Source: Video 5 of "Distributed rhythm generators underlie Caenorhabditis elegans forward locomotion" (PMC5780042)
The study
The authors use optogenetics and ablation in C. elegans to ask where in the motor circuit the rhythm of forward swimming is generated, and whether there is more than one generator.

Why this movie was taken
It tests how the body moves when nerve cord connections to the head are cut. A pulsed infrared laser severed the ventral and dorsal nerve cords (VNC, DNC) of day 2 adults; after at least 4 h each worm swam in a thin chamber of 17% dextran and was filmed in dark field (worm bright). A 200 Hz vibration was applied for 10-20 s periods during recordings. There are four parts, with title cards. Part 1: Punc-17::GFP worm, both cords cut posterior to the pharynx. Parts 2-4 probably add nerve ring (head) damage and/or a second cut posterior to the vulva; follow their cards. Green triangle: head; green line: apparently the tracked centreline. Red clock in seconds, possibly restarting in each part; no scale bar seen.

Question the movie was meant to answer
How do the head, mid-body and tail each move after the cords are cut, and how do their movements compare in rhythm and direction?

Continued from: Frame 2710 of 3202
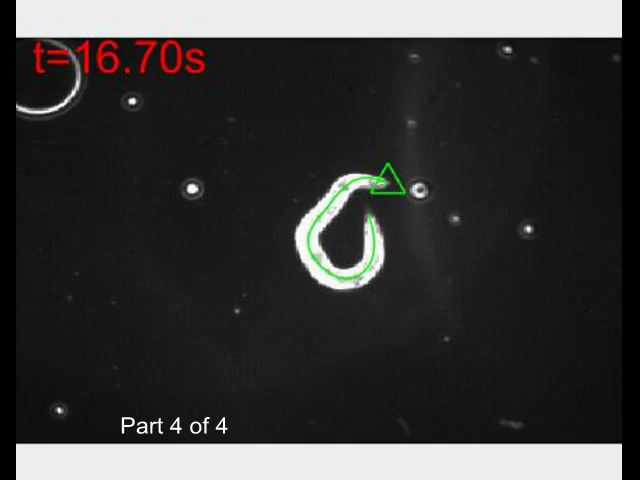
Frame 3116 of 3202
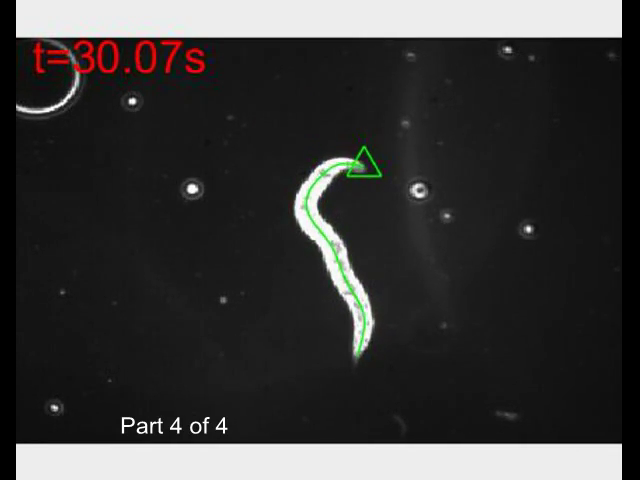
The fourth worm's head keeps changing sides while the rear slowly unwinds without a rhythm. Head motor neurons open the curl by about 19 s, swing the front the other way by about 19.9 s, and curl the tip back from 20.5 s. Strong curls recur at about 22–23, 26.5 and 30 s, with partial opening near 25 s and a brief flip to the other side at 28.3–29 s. Smaller, quicker flexions ride on these swings, which come about every 4 s.

The reversal at 19.9 s is not confined to the head. It moves back past a third of the body and replaces the front part of the old rear bend by 20.5 s, then stalls near mid-body. Tissue or stretch coupling could have carried it past the cut behind VB3. Later head curls leave only a weak middle counterbend, which fades by 30.07 s.

Behind it the rear bend stays deep until about 22 s, then shrinks in place. The tail changes sides once, at about 21.5 s, and holds the new curve. Pure relaxation would not easily create that curve, so tail motor neurons probably drive one side, though drag or towing could contribute. No cycles appear in the rear, so its drive may be fading, perhaps after vibration (timing unmarked). The worm makes little headward progress.

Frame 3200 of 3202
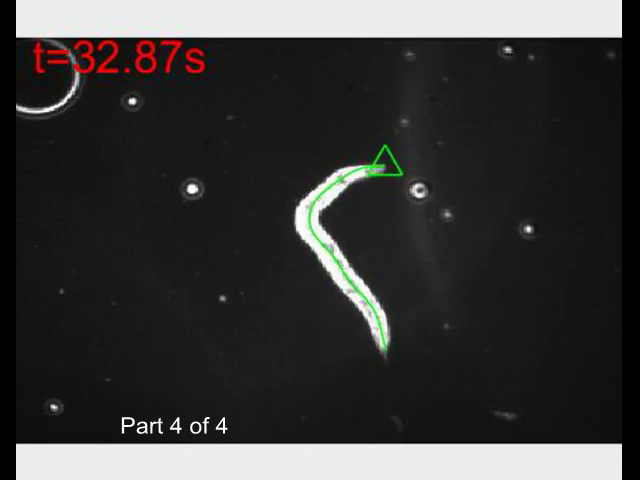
The fourth worm ends with its head circuit still active and its rear nearly quiet. Head motor neurons deepen the curl by 31.07–31.47 s, hold it for about a second, then let the head swing open between 32.47 and 32.87 s. The bend left behind stays sharp about a third of the way back, probably near the cut behind VB3, and begins to extend toward mid-body. The recording stops before it shows how far the bend will travel.

The middle stays almost straight until then. The tail's opposite curve eases by about 31.5 s and then stays shallow, consistent with fading muscle drive, though the head's swing may have helped turn the rear.

Here the rear does not follow the head's tempo, but shows no rhythm of its own. Across the four worms, the best evidence for generators outside the head is the once-a-second waves beside a head beating twice as fast or hardly bending (first and second worms), and a tail beating about twice as fast as the isolated middle (third worm). The fourth worm's tail beat only in its first seconds. With the vibration periods unmarked, what starts and stops these bouts stays open.

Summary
In forward swimming, B-type motor neurons excite muscle on one side while D-type neurons relax the other; alternation bends the body, and stretch coupling helps pass bends tailward. Cord cuts remove head input but leave local motor neurons, muscle and cuticle.

In worm 1, the body behind the cut sent bends tailward about once a second while the head flexed about twice a second. The rear paused at 10–13 s while the head continued, and from 16.4 s it alternated while the head held still. In worm 2, the damaged head kept one shallow curve, yet the body cycled at 0.85–0.95 Hz, with bends travelling tailward from just behind the head. In worm 3, cut twice with a damaged head, the isolated middle cycled at about 0.6 Hz and the tail at about 1.1–1.4 Hz. In worm 4, cut twice with no head damage listed, the tail beat at 0.74 Hz beside a nearly still middle for about 4 s; a head bend then crept across both cuts, and the rear held one bend before slowly unwinding.

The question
Largely answered for these four worms. Head, middle and tail can each bend rhythmically after the cuts, at different tempos. Head and body differed in worm 1 (frames 151–691), the body cycled behind a head that hardly bent in worm 2 (847–1261), and the tail outpaced the middle in worm 3 (1615–1910). During active bouts bends behind the cuts travelled tailward, the forward-swimming direction, and worms 1–3 gained ground during them. This supports at least two generators outside the head, probably one in the middle and one in the tail.

Limits remain. Worm 1's head and body were near a two-to-one ratio, so a lock is possible. Worm 4's head and tail shared a tempo over a few cycles, and its middle showed no steady rhythm. Some bends crossed the cuts, so tissue or stretch coupling persists. Rates above about 2 Hz lie near the sampling limit, vibration periods are unmarked, and no uncut worm is shown. In a companion recording on cord-isolated worms, the mock control undulated at about 1 Hz, while a worm lacking DB and VB neurons showed only slow bends without that rhythm until late in the recording, consistent with B neurons being needed.

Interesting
1. Worm 3's tail beat about twice as fast as its middle, and worm 2's tail briefly flipped faster than its body. Tail circuits may have a higher natural tempo that the intact cords normally hold down. The difference in worm 3 is clear; its cause is not. Repeating the cuts at several positions, with full-rate curvature, would test for a gradient.

2. Worm 4's head bend took about 4 s to reach the tail (6.3–10.1 s), against 1.0–1.6 s per body length for waves in worms 1 and 2. Slow passage across cuts may be stretch coupling without the cords. Moving the head passively while imaging calcium in B neurons behind the cut would test this.

3. Worm 3's middle flexed across a wide region at once, then peaked nearer the head (16.93–17.53 s), unlike its earlier tailward waves. Local circuits might start bends at variable places, perhaps through A-type neurons, which are local oscillators for backward movement [PMC5780044]. Confidence is low, as it was seen once. Silencing A neurons would test it.

